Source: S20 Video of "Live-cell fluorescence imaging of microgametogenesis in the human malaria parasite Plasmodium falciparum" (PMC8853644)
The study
The authors develop a live widefield fluorescence method to film male gametocytes of P. falciparum (strain NF54, cultured in human red blood cells) after they are activated to form male gametes, and use it to examine the effects of drugs on this process.

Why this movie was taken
It is one of several movies of gametocytes treated with 1294 (10 µM, 3 h at 37°C before imaging), an inhibitor of the parasite kinase CDPK4. Gametocytes are activated by adding them to ookinete medium at room temperature. SiR-tubulin (magenta) labels microtubules, WGA-488 (green) the host red blood cell membrane, and Vybrant DyeCycle Violet (blue) DNA. Single merged panel; each frame is a 2D maximum intensity projection of a z-stack (0.2 µm steps, 100x oil objective). The file has 3 frames. Early stages were generally filmed within 0–10 min of activation, but the times of these frames and the scale are not given.

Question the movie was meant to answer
With 1294 present, what do the parasite's shape, microtubules and DNA, and the host red cell membrane look like, and do they change over the frames?

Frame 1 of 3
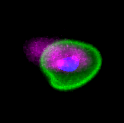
A single malaria male gametocyte is probably held at an early step of becoming gametes, and it may no longer be enclosed by a red cell. Normally, activation raises cGMP and then calcium. The crescent-shaped parasite rounds up as its cortical microtubules disassemble, replicates its DNA three times to about eight genomes, builds spindles in the nucleus and axonemes in the cytoplasm, breaks out of the red cell and releases flagellated gametes. CDPK4, a calcium-activated kinase, is needed in P. berghei to start the first DNA replication and build the first spindle (PMC5457135), so 1294 tests how far the parasite gets without it.

Here the parasite is an oval about twice as long as wide, so it has probably lost its crescent without becoming a sphere. SiR-tubulin shows one continuous body, and about a quarter of it lies beyond the WGA-labelled red cell outline with no WGA on it. An intact host should cover the whole parasite, so this may be an extracellular parasite overlapping a separate red cell or ghost in projection, one partly out of its host, or one that moved between recordings of the two labels. The study's other 1294-treated parasites lie outside WGA outlines without a coat, which favours the first. The DNA is one compact mass near one end, though ploidy cannot be judged. Tubulin is largely diffuse, with two blurred accumulations beside the DNA that could be organising centres or merely thicker cytoplasm around the nucleus. No spindle or axoneme-like filaments resolve.

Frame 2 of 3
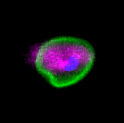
The gametocyte stays stalled, keeping its shape while its position relative to the red cell changes. Its tubulin-filled body keeps the same length and width and turns by only about ten degrees, and the WGA outline turns by a similar amount. The two slide over each other by roughly a seventh of the red cell's length. This brings the DNA-bearing end of the parasite out to the WGA rim and leaves only about a tenth of its body beyond the rim at the opposite end. The exposed end has therefore become overlapped by the red cell rather than shrinking or drifting off as a neighbour. The WGA outline stays closed, but that shows only that this red cell is intact, not that it contains the parasite.

The DNA remains one mass, turned slightly and somewhat smaller in projection, with no sign of division. Lack of enlargement is weak evidence about replication: in P. berghei, nuclei still swell without CDPK4 although replication and the spindle fail (PMC8789139), and turning of the nucleus also alters its projected area.

Tubulin keeps its two accumulations at nearly the same places in the parasite and at almost the same brightness, so they are lasting features of its cytoplasm or nucleus. Both blend into the surrounding signal, no spindle forms between them, and no axonemes appear.

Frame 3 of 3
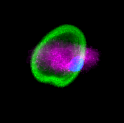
The red cell turns and slides across the gametocyte, while the gametocyte itself barely changes. The WGA outline, carrying its shallow dent, rotates by about forty degrees, yet the parasite keeps its orientation, length and width. The red cell also shifts toward the parasite's DNA-poor end, so the DNA-bearing end now projects beyond the rim without WGA and only a sliver projects at the other end. The DNA overlaps the rim because the two cells moved past each other; it keeps nearly the same place within the parasite.

This independent movement favours a parasite lying against a separate red cell or ghost over one held tightly inside an intact host. A parasite partly out of its host, or movement between recordings of the labels, remains possible. The timing of any egress cannot be told, because no rupture is seen.

The DNA remains a single mass of similar size. Both tubulin accumulations persist in their places, about a tenth weaker or less; the one toward the DNA-bearing end now lies at the WGA rim, where the overlapping label hides it. No spindle or axonemes resolve. This fits an early CDPK4 block, although unknown timing prevents proof.

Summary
An activated male gametocyte normally relays cGMP and calcium signals to CDPK4, which in P. berghei is needed to start DNA replication and build the first spindle (PMC5457135). Rounding and red cell rupture accompany this program. Frame times are unknown, so rates cannot be given.

In all three frames, this 1294-treated parasite is the same oval, about twice as long as wide, with one DNA mass near one end, diffuse tubulin and two blurred tubulin accumulations beside the DNA. What changes is its relation to the WGA-labelled red cell. In frame 1, about a quarter of the parasite extends past the red cell outline at the DNA-poor end; in frame 2, about a tenth does. By frame 3, the red cell has rotated about forty degrees while the parasite has not, and the DNA-bearing end projects instead. The projecting parts carry no WGA. The parasite therefore shows no visible gamete assembly, which fits an early block, and is probably overlapping a red cell rather than enclosed by it.

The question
The movie answers partly. The parasite stays oval throughout, neither crescent-shaped nor spherical. Its microtubule signal is mainly diffuse; the two accumulations beside the DNA persist with slight dimming in frame 3. No frame resolves a spindle or axonemes, whereas an untreated parasite in the same study shows a sharp spindle and then filaments inside a complete WGA ring. The DNA remains one mass, somewhat smaller in projection after frame 1. WGA outlines an intact red cell or ghost in all frames, but the parasite is never wholly within it, so the movie does not show an intact host around the parasite, nor does it show egress happening. One cell and unknown times prevent attributing these features securely to 1294.

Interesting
First, the parasite may already be outside its host. Parts of it carry no WGA, it does not turn with the red cell between frames 2 and 3, and other 1294-treated parasites in the study have no WGA coat. In earlier work, WGA applied before activation stayed on the red cell membrane, so its absence marked emerged gametes (PMC4194377). Egress might thus proceed without CDPK4 activity, while gamete assembly does not. Confidence is moderate that the parasite is not enclosed, low on how it got out. Optical sections showing which cell lies above, with a vacuole-membrane marker, would test this.

Second, the two tubulin accumulations could be separated organising centres, but they are broad and no spindle joins them. In P. berghei without CDPK4, the organising centre looked unchanged two minutes after activation, and later nucleated 3–4 axoneme bundles from a single site (PMC8789139). Thicker cytoplasm around the nucleus may explain them better; confidence in separated centres is low. Centrin and tubulin expansion microscopy at fixed times, with and without 1294, would decide.

Third, the parasite lost its crescent without becoming a sphere. P. falciparum lacking CDPK4 still becomes spheroid (PMC8561384), so this cell may be early in rounding or may be rounding slowly under the drug; confidence is low. Longer timed recordings of shape with and without 1294 would separate these.

